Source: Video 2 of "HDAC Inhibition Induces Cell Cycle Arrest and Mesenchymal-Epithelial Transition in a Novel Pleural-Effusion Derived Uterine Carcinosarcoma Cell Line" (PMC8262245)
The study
The authors established a cell line, PF338, from the pleural effusion of a patient with uterine carcinosarcoma, a tumour with carcinomatous and sarcomatous components, and tested several drugs on it in culture.

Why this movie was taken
To follow live PF338 cells before and during treatment with SAHA, a pan-histone deacetylase inhibitor. Cells were plated in 24-well plates and filmed in CO2-independent medium with 10% serum by inverted phase-contrast microscopy, with no fluorescent marker. The legend says SAHA or solvent was added after 24 h of filming; this single-field file is taken to be a SAHA well, but that and the dose are not confirmed. Images were taken every 5 min; the printed clock runs from 2020-01-30 15:39 to 2020-02-05 06:36 (about 135 h), so the roughly 405 distinct frames are about 20 min apart if evenly spaced. No scale bar is given.

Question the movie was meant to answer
Do the shape, growth or behaviour of the cells differ before and after the drug is added, and if so, how and when?

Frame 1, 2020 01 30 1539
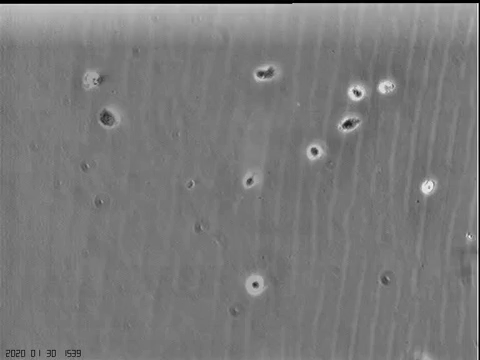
PF338 cells are tumour cells that once survived in pleural fluid and must now attach to plastic, spread, crawl and divide. They come from a carcinosarcoma, a tumour whose cells can range between compact, epithelial-like and elongated, mesenchymal-like forms, so cell shape is a useful readout here. Shape depends on integrin adhesions and the actin and microtubule cytoskeleton, and also on which genes chromatin leaves accessible. Histone deacetylases remove acetyl groups from histones, and from other proteins such as tubulin. SAHA blocks these zinc-dependent enzymes; in other cancer cells this often induces p21, stops the cycle, and causes flattening and elongation or apoptosis. The drug, if this is the SAHA well, is due after about 24 h, so this frame belongs to the untreated baseline.

At this moment roughly ten cells sit alone, with no colonies and few neighbours close enough to touch. Most are round and ringed by a strong phase halo, so they are thick and barely spread; a few are oval with a dark, granular body and may be starting to flatten. Recent plating and incomplete adhesion probably explain this, but a single frame cannot separate poorly attached cells from mitotic or dying ones. Whether they spread and divide over the coming hours will tell.

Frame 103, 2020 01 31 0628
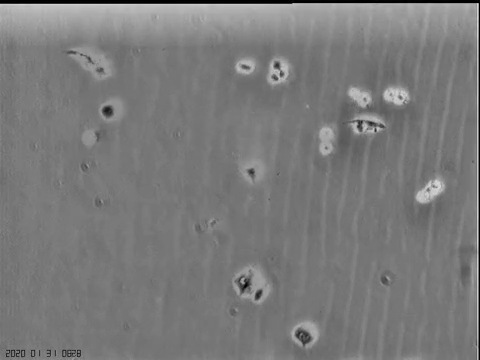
The PF338 cells have attached, and several are probably completing their first divisions on plastic, all before the drug is due (the printed clock here reads 08:28). The cell lowest in the original group flattens into an oval, lengthens, and within 40 minutes, by 23:28, becomes two dark bodies that stay together, as sister cells would. The clearest candidate is the round cell near the top middle: its single dark centre becomes two between 06:28 and 06:48 and three by 07:28. A division, perhaps into three, fits, but lobing of one cell is possible. Four bright cells in the upper cluster and beyond it become two-lobed one after another between about 01:30 and 07:00, each perhaps a pair of daughters. No mitotic plate or furrow is resolved.

Other cells polarise. One in the cluster stretches into a pointed spindle, and the cell at upper left alternates between compact and elongated, suggesting actin and microtubule remodelling rather than fixed cell types. Many cells stay thick and haloed, so adhesion remains modest, but their apparent doubling argues against the earlier concern that most were dying. Elongation without SAHA means that shape alone cannot later prove a drug effect. At least two other cells enter the field, so number alone is not growth.

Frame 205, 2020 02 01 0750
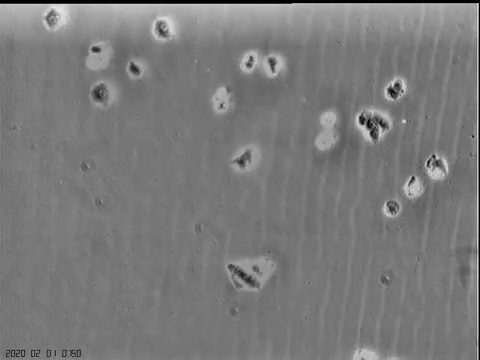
The PF338 population stays alive and motile across the time SAHA is due (about 15:40 on 31 January), without a uniform response some 10 h later (the printed clock reads 01:50). Between 15:10 and 15:48, the longest gap in the clock so far, the field shifts, one upper-cluster cell and the detached lowest cell vanish, and single round cells appear near the far-right pair and the upper-left cells. Handling and fluid flow during drug addition probably moved weakly attached cells, so changes in number here are poor evidence of growth or death. The lowest cell had already let go by itself, rounding into a bright ball by 14:10.

Before that, the two lobes of the far-right cell had separated into distinct cells by about 11:10, strengthening the case for division. The vertical pair in the upper cluster became one body and later two-lobed again, so my earlier division call there is doubtful.

Upper-left cells stretched into long spindles by 17:10–20:10, but all were compact by 01:50. The lower pair instead spread into a thin, angular sheet around an elongated dark body, and the upper-cluster cells gathered into a multi-bodied clump. Flattening would fit HDAC inhibition, yet one pair cannot distinguish it from continued adhesion, and there is no widespread blebbing or fragmentation to suggest apoptosis.

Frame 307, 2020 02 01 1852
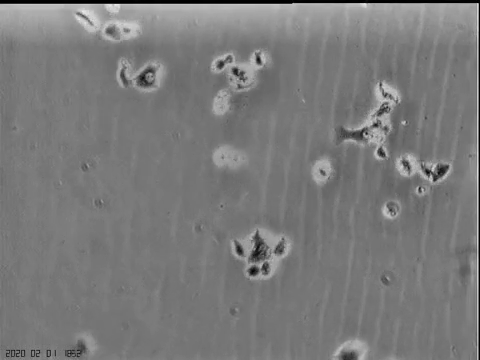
PF338 cells become more adhesive and more associated with neighbours, about 27 h after SAHA is due, and at least one group still divides. In the lower group, a dark cell flanking the large nucleated one turns round and bright by 14:32, stays so for about 40 minutes, and by 15:32 two dark bodies have moved apart from its place. Mitotic rounding followed by cytokinesis fits this sequence best. Another spindle emerges from the pale cap of the group between about 12:10 and 13:50. From two or three bodies in the early hours the group reaches about six by 18:52, with no arrivals seen, so division there is not fully arrested about a day after the planned addition. A dark cleft in a far-right cell at about 04:30 also precedes two angular, separating bodies by 06:50, probably another division.

The upper-right clump stays compact until about 13:00, then opens within six hours into a branched chain, with one broad, dark, low-halo extension. That suggests stronger integrin adhesion and actin-driven spreading. Spreading is not uniform or one-way: the two pale cells left of the clump apparently merge by 08:10, stretch into a spindle by 15:52, then round up again. One small round cell below the far-right group barely moves.

Delayed flattening fits HDAC inhibition, but continued recovery could produce it too.

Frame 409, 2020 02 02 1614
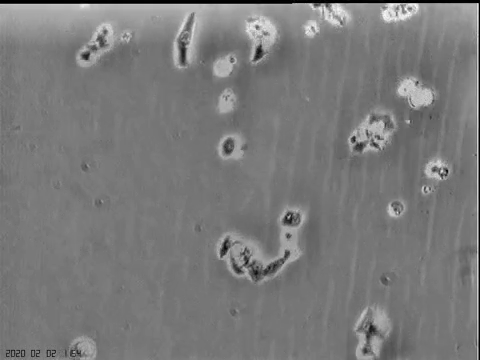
About 44 h after the planned SAHA addition (the printed clock reads 11:54), PF338 cells diverge: some hold a spread, elongated form while others round up and let go. One upper-left cell moves away from its neighbour, becomes a spindle by about 22:00 and still holds that shape, longer than earlier spindles, suggesting stable adhesions and cytoskeletal polarity. The lower group also rearranges from compact bodies into an arched, linked chain.

The upper-right group stretches until about 22:00, then retracts within about three hours into a lobed clump, so the adhesion gain I described earlier was not sustained there. The round cell beside it, which had formed when two pale bodies merged, loses its dark centre, swells into a bright disc with a beaded rim and stays undivided for about ten hours. It shifts toward the clump at about 11:14 and is gone by 11:34, just as the bright mass above the clump doubles in size, so it has probably detached, floated there and stuck. Detachment is therefore its outcome; mitotic failure or swelling before death could each have led to it, and HDAC inhibitors disturb mitosis in other cancer cells.

No division is clear, and widespread fragmentation is absent. Persistent elongation fits SAHA, but mixed behaviour without a control does not prove it.

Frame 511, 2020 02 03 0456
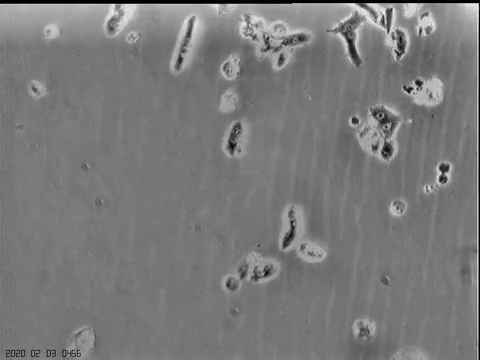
About 61 h after the planned SAHA addition, more PF338 cells hold spread or elongated forms, while a second group stays round or collapses. The upper-left spindle keeps its place and long axis for the whole 17 h, ending more rod-like, which implies stable adhesions and a persistent microtubule axis. Near the top edge, a cell with three tapering processes appears by the end. In the right-hand clump, flat, angular cells show clear nuclei and nucleoli; they retract almost completely between 20:36 and 21:16, stay contracted for about two and a half hours, and re-spread between about 23:40 and 01:40, so adhesion there is still renewed. Two nuclei in one sheet could be neighbours or one binucleate cell.

At the far right, a bright body beside a dark one changes abruptly: between 01:56 and 02:16 the bright partner becomes small and dark too, leaving two compact bodies that then stay still. Sudden condensation without re-spreading fits death better than division.

The lower chain breaks into separate groups early, so those contacts were weak. The small round cell near the far-right pair neither spreads nor divides, and dark beads gather beside the bright upper-right mass, possibly from dying cells. I see no unequivocal division. Flattening with little proliferation fits HDAC inhibition, but slow recovery or culture stress remains possible.

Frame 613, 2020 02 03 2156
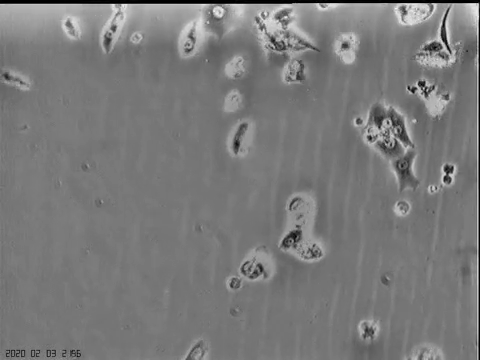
About 78 h after SAHA is due, PF338 cells diverge further: some flatten well while others round up or look lifeless. In the right-hand clump, cells spread into a thin, angular sheet with several clear nuclei by about 13:00. A lower cell then extends and nearly separates, with one nucleus and concave edges. It probably crawled out, since I see no mitotic rounding, and concave edges suggest actomyosin tension between adhesions.

Elongation remains reversible. The upper-left rod shortens into an oval, so its adhesions were less stable than I proposed. The far-left cell throws out a long process around 10:30, soon compacts, and moves around the field edge.

Below the upper cluster, a cell that had rounded off fills with large phase-bright, vacuole-like bodies from about 13:00 to 20:00, then is angular again by 21:56, so this state can be reversed.

A ringed disc stands out beside the bright, beaded mass by about 17:15 and is gone by 20:56, and a second rimmed disc swells on the upper cell of the lower group from about 18:30. Both are probably blisters on failing cells. The dark far-right pair stays inert, as dead cells would. Flattening without clear division fits HDAC inhibition, but culture stress could also explain the non-spreading cells.

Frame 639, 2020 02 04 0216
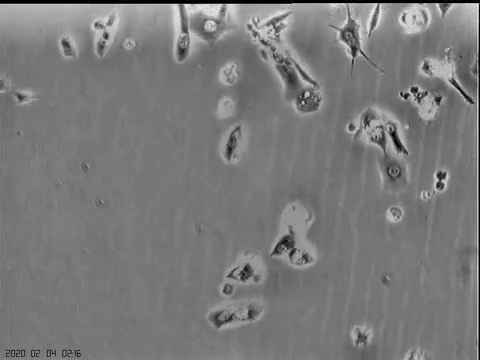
About 83 h after the planned SAHA addition, surviving PF338 cells still remodel and migrate vigorously, without clear division. Near the top edge, a rounded cell flattens within about 40 minutes and grows long, thin processes by 02:16, so rounding here is not always a step toward death. Arborised shapes are known after HDAC inhibition in other cells, but this could also be ordinary spreading.

In the right-hand clump, a cleft opens as one cell narrows into a spindle. The lower cell keeps a clear nucleus but loses its sharp concave corners and stays tethered by a thin strand, so its separation is incomplete and its tension has probably redistributed.

Below the upper cluster, the angular cell rounds and fills again with phase-bright, vacuole-like bodies as a neighbour stretches toward it. Its second filling makes simple one-way degeneration less likely; macropinocytosis or autophagy could also explain it. Another cell, itself carrying bright granules, crawls in from the lower edge to the lower group, while the dark far-right pair remains inert. The selective survival fits drug stress but is not specific to it.

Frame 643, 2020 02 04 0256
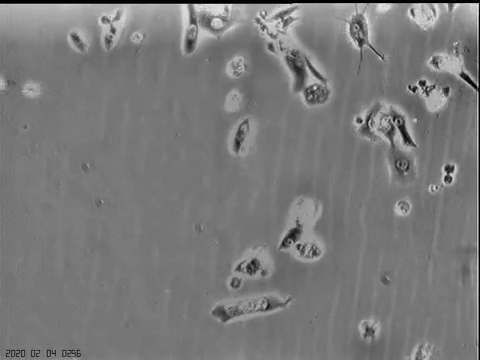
Within 40 minutes, PF338 cells near each other extend and retract independently, so about 83 h after the planned SAHA addition shape is still set by local adhesion and cytoskeletal activity. The lowest cell or joined pair lengthens by about a third and ends in a pointed process, mostly by advance of that one tip while its other end hardly moves, as leading-edge protrusion would produce. In the right-hand clump, the left side fans into a thin sheet, probably by Arp2/3-driven actin growth, while the tether to the lower cell holds.

Near the top edge, the branched cell shortens and thickens its longest process, and the adjacent spindle rounds up within about 20 minutes. Such fast loss suggests adhesion release and actomyosin contraction, and weakens any reading of arborisation as a stable drug-induced state. Beneath the upper cluster, the vacuolated cell stays round as a gap opens between the two cells reaching it; its largest bright body becomes less prominent, so its fate remains open.

The inert far-right pair shifts along with its surroundings, which is field drift rather than migration. I see no division.

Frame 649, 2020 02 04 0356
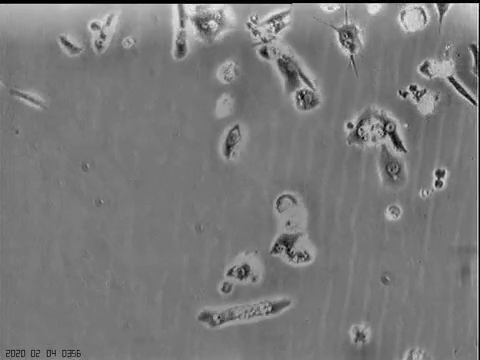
About 84 h after the planned SAHA addition, PF338 cells still remodel adhesions within tens of minutes, some spreading while close neighbours retract. At the far left, a bright, thick cell flattens into a thin spindle within 20 minutes and keeps that form, so elongation can follow rounding very quickly. Near the top edge, the branched cell instead loses one of its two lower processes by 03:16, further evidence that arborisation is unstable here.

In the right-hand clump, the dark arm toward the lower cell retracts, and that cell's own tapered tip now keeps the contact. Two nuclei with nucleoli become clearer in the clump, from one binucleate cell or two neighbours.

In the lower group, a dark cell spreads against its granular neighbour, which becomes crescent-shaped, probably by overlap or pushing. Above them a rimmed disc forms by 03:36, possibly a membrane blister. The lowest cell extends smoother, longer tips. The far-right pair stays inert, and I see no division.

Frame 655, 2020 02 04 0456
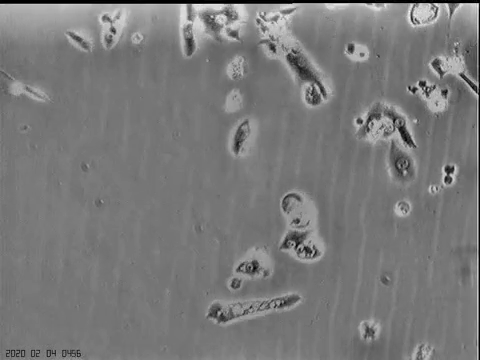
About 85 h after the planned SAHA addition, the PF338 cells show how abruptly adhesion can fail. Near the top edge, the branched cell is still putting out extra fine processes at 04:16, but by 04:36 it has probably collapsed into a bright round body further down, toward where its lower processes reached. By 04:56 that body has moved back and split into a dark knob beside a pale lobe. Its mobility suggests near-detachment, and its unequal lobes fit blistering or early death better than division, although re-spreading remains possible. This collapse ends the arborised state.

In the upper cluster, a slender cell, or arm, hooks over and presses along the round vacuolated cell, narrowing the gap that had opened between them; contact, engulfment and simple overlap look alike here. At the far left, a bright swelling appears on the spindle, either local rounding or a second cell. The rimmed disc in the lower group persists, so if it is a blister it is long-lived. I see no clear division.

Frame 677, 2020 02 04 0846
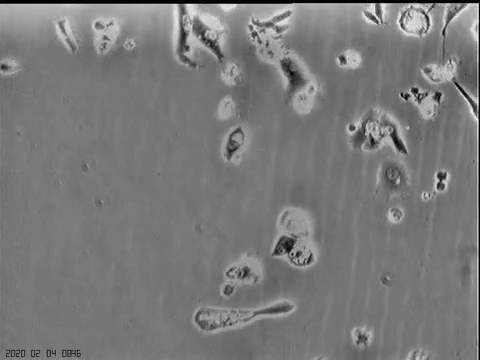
About 89 h after the planned SAHA addition, PF338 cells still remodel adhesion and polarity, but the collapsed branched cell has not recovered. Below the right-hand clump, the tethered cell pulls its tapered tip free by 06:36 and spreads into a broad, thin sheet with a clear nucleus and a frayed edge. Separation is now complete, and release of tension on the tether probably lets the cell spread in all directions.

The lowest cell or joined pair becomes club-shaped, with a thick vacuolated body and a slim process, so its earlier two-ended extension has become asymmetric. Along the top edge, a once-clustered cell opens into a large angular form. At the far left, the bright swelling lies apart from the spindle by 05:16, so it was probably a second cell; the spindle itself rounds by 05:56, elongates again by 07:56 as it slips partly out of the field, and a compact cell is at the edge afterwards.

The collapsed branched cell keeps its unequal knob and lobe for nearly four hours, supporting dying over division. The vacuolated cell turns bright and loses its dark contents as its neighbour shortens, possibly degenerating. I see no division.

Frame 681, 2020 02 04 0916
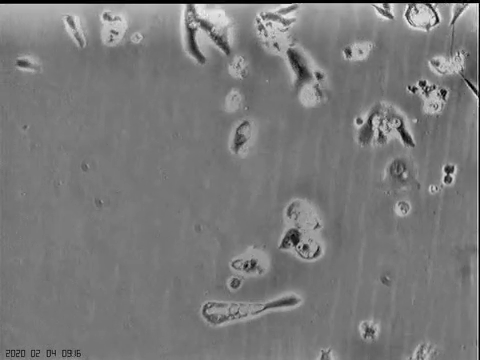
In the 40 minutes to 09:16, about 90 h after the planned SAHA addition, PF338 cells keep reworking their edges while the nucleus stays intact in the best-spread one. In the right-hand clump, the fan-like left side narrows into separate dark arms with deeper clefts between them, probably as unsupported membrane retracts between remaining adhesions. The detached cell below thins further: its nucleus and nucleolus stay clear, but the sheet's edge becomes faint and one corner tapers.

The collapsed branched cell lengthens its pale lobe and puts a small projection at the far end. It may be blebbing or trying to re-spread, so dying is not certain. The vacuolated cell gains a dark knob near its neighbour and a ragged outer margin, which fits blebbing or renewed protrusion.

At the far left, a cell elongates and moves into the field beyond the shared drift, so it probably crawls. The inert pair only drifts, and I see no division.

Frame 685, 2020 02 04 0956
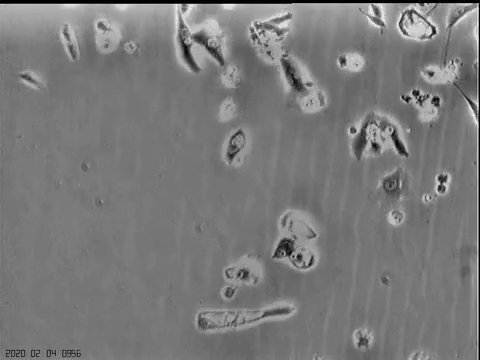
About 90 h after the planned SAHA addition, PF338 cells are flattening and redrawing their edges into points and corners, consistent with actomyosin tension between a few remaining adhesions. The lowest cell's rounded end becomes square, and its round vacuole outlines give way to oblique lines, so the vacuoles have probably been flattened or emptied as the thick body thinned. In the lower group, the rounded upper cell takes on a leaf-like outline with a sharp corner. The right-hand clump's blunt left arm tapers to a point.

The detached cell pulls in its faint margin and forms a corner facing the clump, so its spreading was temporary; its nucleus and nucleolus stay clear.

The vacuolated cell extends a dark-edged projection by about 09:36, which then curves along its side while granules reappear inside, making simple degeneration less certain. The collapsed branched cell loses its small projection, favouring blebbing over re-spreading. The far-left cell keeps crawling against the field drift; the inert pair does not. No division is visible.

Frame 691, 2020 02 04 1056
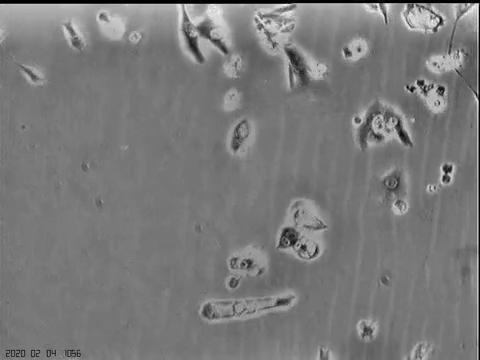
About 91 h after the planned SAHA addition, PF338 cells show strong, directed spreading next to collapsing neighbours. Below the upper cluster, the dark cell beside the vacuolated one broadens at its lower end, developing a straight prong and a faint, thin margin by 10:56, as actin-driven protrusion onto the plastic would produce. The vacuolated body shrinks from 10:16 onward and ends as a small granular mass beside the dark cell. It may be contracting, losing material or flattening into its neighbour; their border is not resolved.

The detached cell resists the field drift and extends its margin toward the small round cell, which drifts passively; by 10:56 they nearly touch. Its nucleus stays clear, so my "temporary" spreading was really a switch in direction. The far-left cell becomes teardrop-shaped with a long, fine process, probably a retraction tail or new protrusion.

A ringed vesicle appears in the beaded mass, fitting continued blistering. The collapsed branched cell keeps its knob and lobe, and I see no division.

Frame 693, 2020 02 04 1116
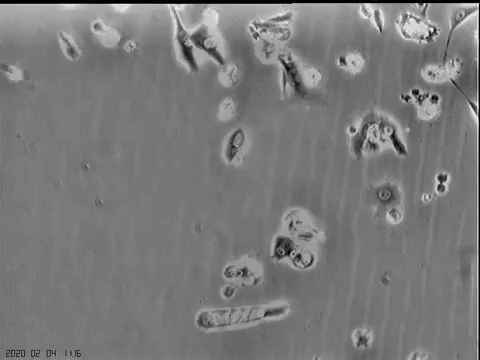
About 92 h after the planned SAHA addition, PF338 cells still protrude and contract within 20 minutes, and one shows a complete step of crawling. At the far left, the teardrop-shaped cell's body now lies about where its long process ended, well beyond the field drift, and the cell is short and bright. The process was therefore probably a leading protrusion that gripped the plastic while actomyosin pulled the body forward, which argues against my retraction-tail alternative.

The upper cell of the lower group loses its sharp corner and becomes lobed and granular, as it would if a peripheral adhesion were released. The detached cell instead exchanges its corner facing the clump for a broader margin around a clear nucleus, so it remains well spread, although its displacement now mostly matches the drift. The vacuolated body rounds into a smoother, bright mass, weakening the idea that it was flattening into its neighbour.

I see no clear division.

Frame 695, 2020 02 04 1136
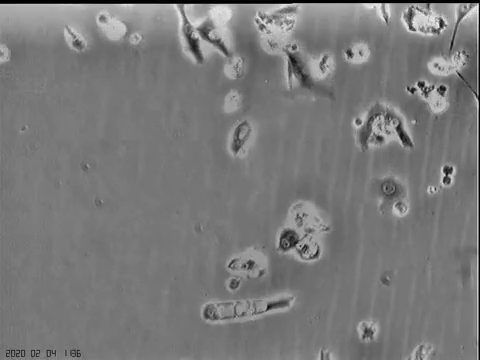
About 92 h after the planned SAHA addition, PF338 cells still build new adhesive edges while others round up. Below the upper cluster, the dark cell turns its faint lower margin into a thin, tapering sheet angled away from its body, probably actin-driven protrusion held by new adhesions. The vacuolated body beside it regains dark, granular contents and shifts slightly away beyond the field drift. This makes absorption into its neighbour less likely, but does not show recovery.

The far-left cell keeps moving outward against the drift and is now cut off by the field edge. Only a short, bright part of it is in view, so its travel can be followed but its shape cannot, and rounding should not be inferred. In the lower group, the dark cell loses its sharp corners and rounds.

The lowest cell or joined pair shows rounded, compartment-like outlines again instead of oblique lines, so my suggestion that its vacuoles had emptied was probably wrong. The detached cell keeps a clear nucleus, the right-hand clump holds its shape, and the inert pair only drifts. I see no division.

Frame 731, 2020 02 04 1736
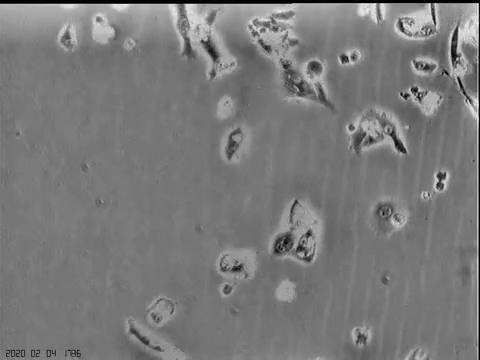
About 98 h after the planned SAHA addition, the lowest PF338 cell or joined pair pulls itself in two, the clearest separation in many hours. Its middle thins by 12:36. By 13:36 two triangular bodies hang on a fine strand, each with a broad outer edge, and by 14:36 they are apart. The stretch suggests opposed crawling. With no mitotic rounding seen beforehand, this may be two neighbours parting, late abscission after an incomplete cytokinesis, or traction-driven splitting of one cell; nuclei are not resolved well enough to choose. Both pieces then round up, as cells do on losing adhesion and tension; the left one starts re-spreading by 17:36, while the right stays bright and round. A separate long spindle crawls in from the lower edge beside the left piece.

The dark cell below the upper cluster spreads into a broad angular sheet. Its vacuolated neighbour becomes a smooth dark sphere by 12:36 and stays so, favouring degeneration. The collapsed branched cell, to its right, keeps its knob and bright lobe until 15:16; by 15:36 the lobe has become a second small dark body. The far-right inert pair arose by the same sudden change, so both are probably dying remains rather than daughters. Elsewhere, the lower group turns angular as adhesions renew.

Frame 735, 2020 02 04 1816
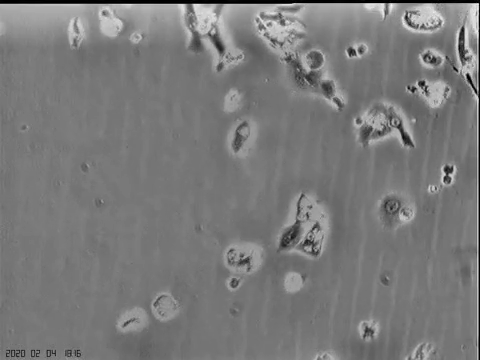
About 99 h after the planned SAHA addition, PF338 cells can still drop an elongated state within 20 minutes. At lower left, the long spindle becomes a bright, round cell by 17:56, so most of its adhesions probably let go; its neighbour also rounds up, and the re-spreading I noted there did not last. By 18:16 the former spindle is oval with a short dark bar lying roughly across its old axis. Mitotic rounding with chromosomes aligning could look like this, making it the best division candidate in many hours, but a membrane fold in a contracting cell would too; only a later split would settle it.

Below the upper cluster, the dark cell's straight prong breaks up into two dark lumps, as a retracting or beading process, or a separate overlying cell, could. The adjacent sphere pales, fitting swelling or lost contents.

In the lower group, the dark cell stretches to a point. The detached cell keeps its clear nucleus; the inert pair only drifts.

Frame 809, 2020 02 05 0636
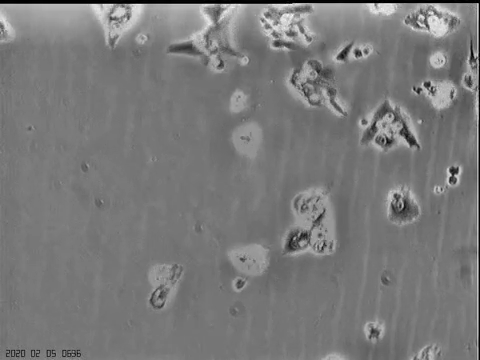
About 111 h after the planned SAHA addition, surviving PF338 cells still crawl, join and re-spread without clear division. The lower-left cell with the dark bar meets its neighbour by 20:16; two joined bodies remain, so my mitosis candidate gains no support. The round cell beneath the lower group joins it by about 21:00.

The supposed breaking prong below the upper cluster becomes a separate dark cell by about 21:16, stretches into a spindle, and by about 02:00 has crawled beside the two inert bodies left by the collapsed branched cell. It is pointed from then on, while those two bodies never re-spread, so the collapse was lasting. Nearby, a branched cell keeps a long process for about seven hours.

The small round cell beside the detached cell is carried onto it from about 22:00, up against the nucleus by 00:36. By 02:36 its bright, haloed outline is gone and a small dark body remains beside the nucleus, as engulfment of a dying cell would look, though overlap cannot be excluded. Of two cells away from the right-hand groups, one near the middle loses its dark contents between about 23:00 and 03:00 and the other, in the lower group, also turns pale with few granules, perhaps swelling or degenerating. Late branching with little proliferation fits HDAC inhibition, but elongation preceded the drug and no control is shown.

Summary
PF338 cells attach through adhesions, and their cytoskeleton repeatedly spreads, stretches and contracts them. HDAC inhibition could shift this balance through transcription and tubulin acetylation, but the movie shows only the shapes.

On 30 January ten mostly round, haloed cells sit alone. Before the planned SAHA addition (about 15:40 on 31 January), several attach, some probably divide, and others form reversible spindles. Between 15:10 and 15:48 that day the clock has its longest gap, the field shifts, and loose cells vanish or arrive, as handling for drug addition would cause.

Division continues for about a day afterwards. A far-right cell splits by 06:50 on 1 February, and in the lower group a cell rounds up at 14:32 and gives two bodies by 15:32. That group, begun by one cell, reaches about six bodies by 18:52 and does not clearly exceed this later. From 2 to 3 February more cells hold elongated, flat or branched forms, while a swollen cell detaches and others become inert. On 4 February cells crawl, branch, collapse and re-spread within tens of minutes, and the long lowest body separates in two by 14:36. By 06:36 on 5 February broad, angular cells coexist with pale, probably degenerating ones. Cells entering the field make numbers a poor measure of growth.

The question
The movie answers partly. Cells do differ before and after the planned addition: compact, thick cells on 30 January give way to elongated, branched and flat cells by 3 February 04:56, and to broad, angular sheets and pale cells by 5 February 06:36. I find no clear division after 1 February 15:32, about 24 h into planned exposure, and motility persists. The change is gradual and uneven, with no sharp switch at addition.

The paper's separate movie of PF338 growing without the drug helps with cause. There too, within 48 h, cells form spindles, flat angular sheets with clear nuclei and vacuolated round cells, so these shapes are not specific to SAHA. What differs is growth: one small untreated clone goes from two to about nine cells in 33 h and keeps enlarging. Loss of division is therefore the stronger candidate drug effect. It fits uterine sarcoma MES-SA cells, in which vorinostat raised p21 within 24 h and 36% were apoptotic by 72 h (PMC2843655). However, that untreated movie was a denser culture filmed in another run, this culture is sparse and the division count rests mainly on one group, and treatment and dose are unconfirmed. Without a matched solvent well, the cause cannot be assigned.

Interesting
First, cells fail in two ways. At the far right (3 February, 01:56–02:16) and in the collapsed branched cell (4 February, 15:16–15:36), a bright body beside a dark one condenses within 20 minutes into a pair of small dark bodies that never re-spread. Two other cells instead turn pale and lose their dark contents (5 February). Condensation could be apoptosis and paling lytic death; moderate confidence in death, low in mechanism. Propidium iodide, annexin V and caspase imaging, with and without a caspase inhibitor, would test this.

Second, a two-lobed pale pair merges into one body (1 February 08:10), stretches, rounds, swells into a disc and detaches (2 February 11:14), and two nuclei share one flat sheet in the right-hand clump (3 February 04:56). Failed cytokinesis could explain these, as could overlapping neighbours; low confidence. Histone and membrane reporters plus DNA-content measurement would distinguish them.

Third, a spread cell crawls to a small, inert round cell (nearly touching, 4 February 10:56). From about 22:00 the small cell moves onto it, and by 02:36 its bright outline has gone, leaving a dark body beside the nucleus. Engulfment of a dying cell is likelier than simple overlap, but confidence is low to moderate. Two-colour confocal imaging and a lysosomal marker would tell.

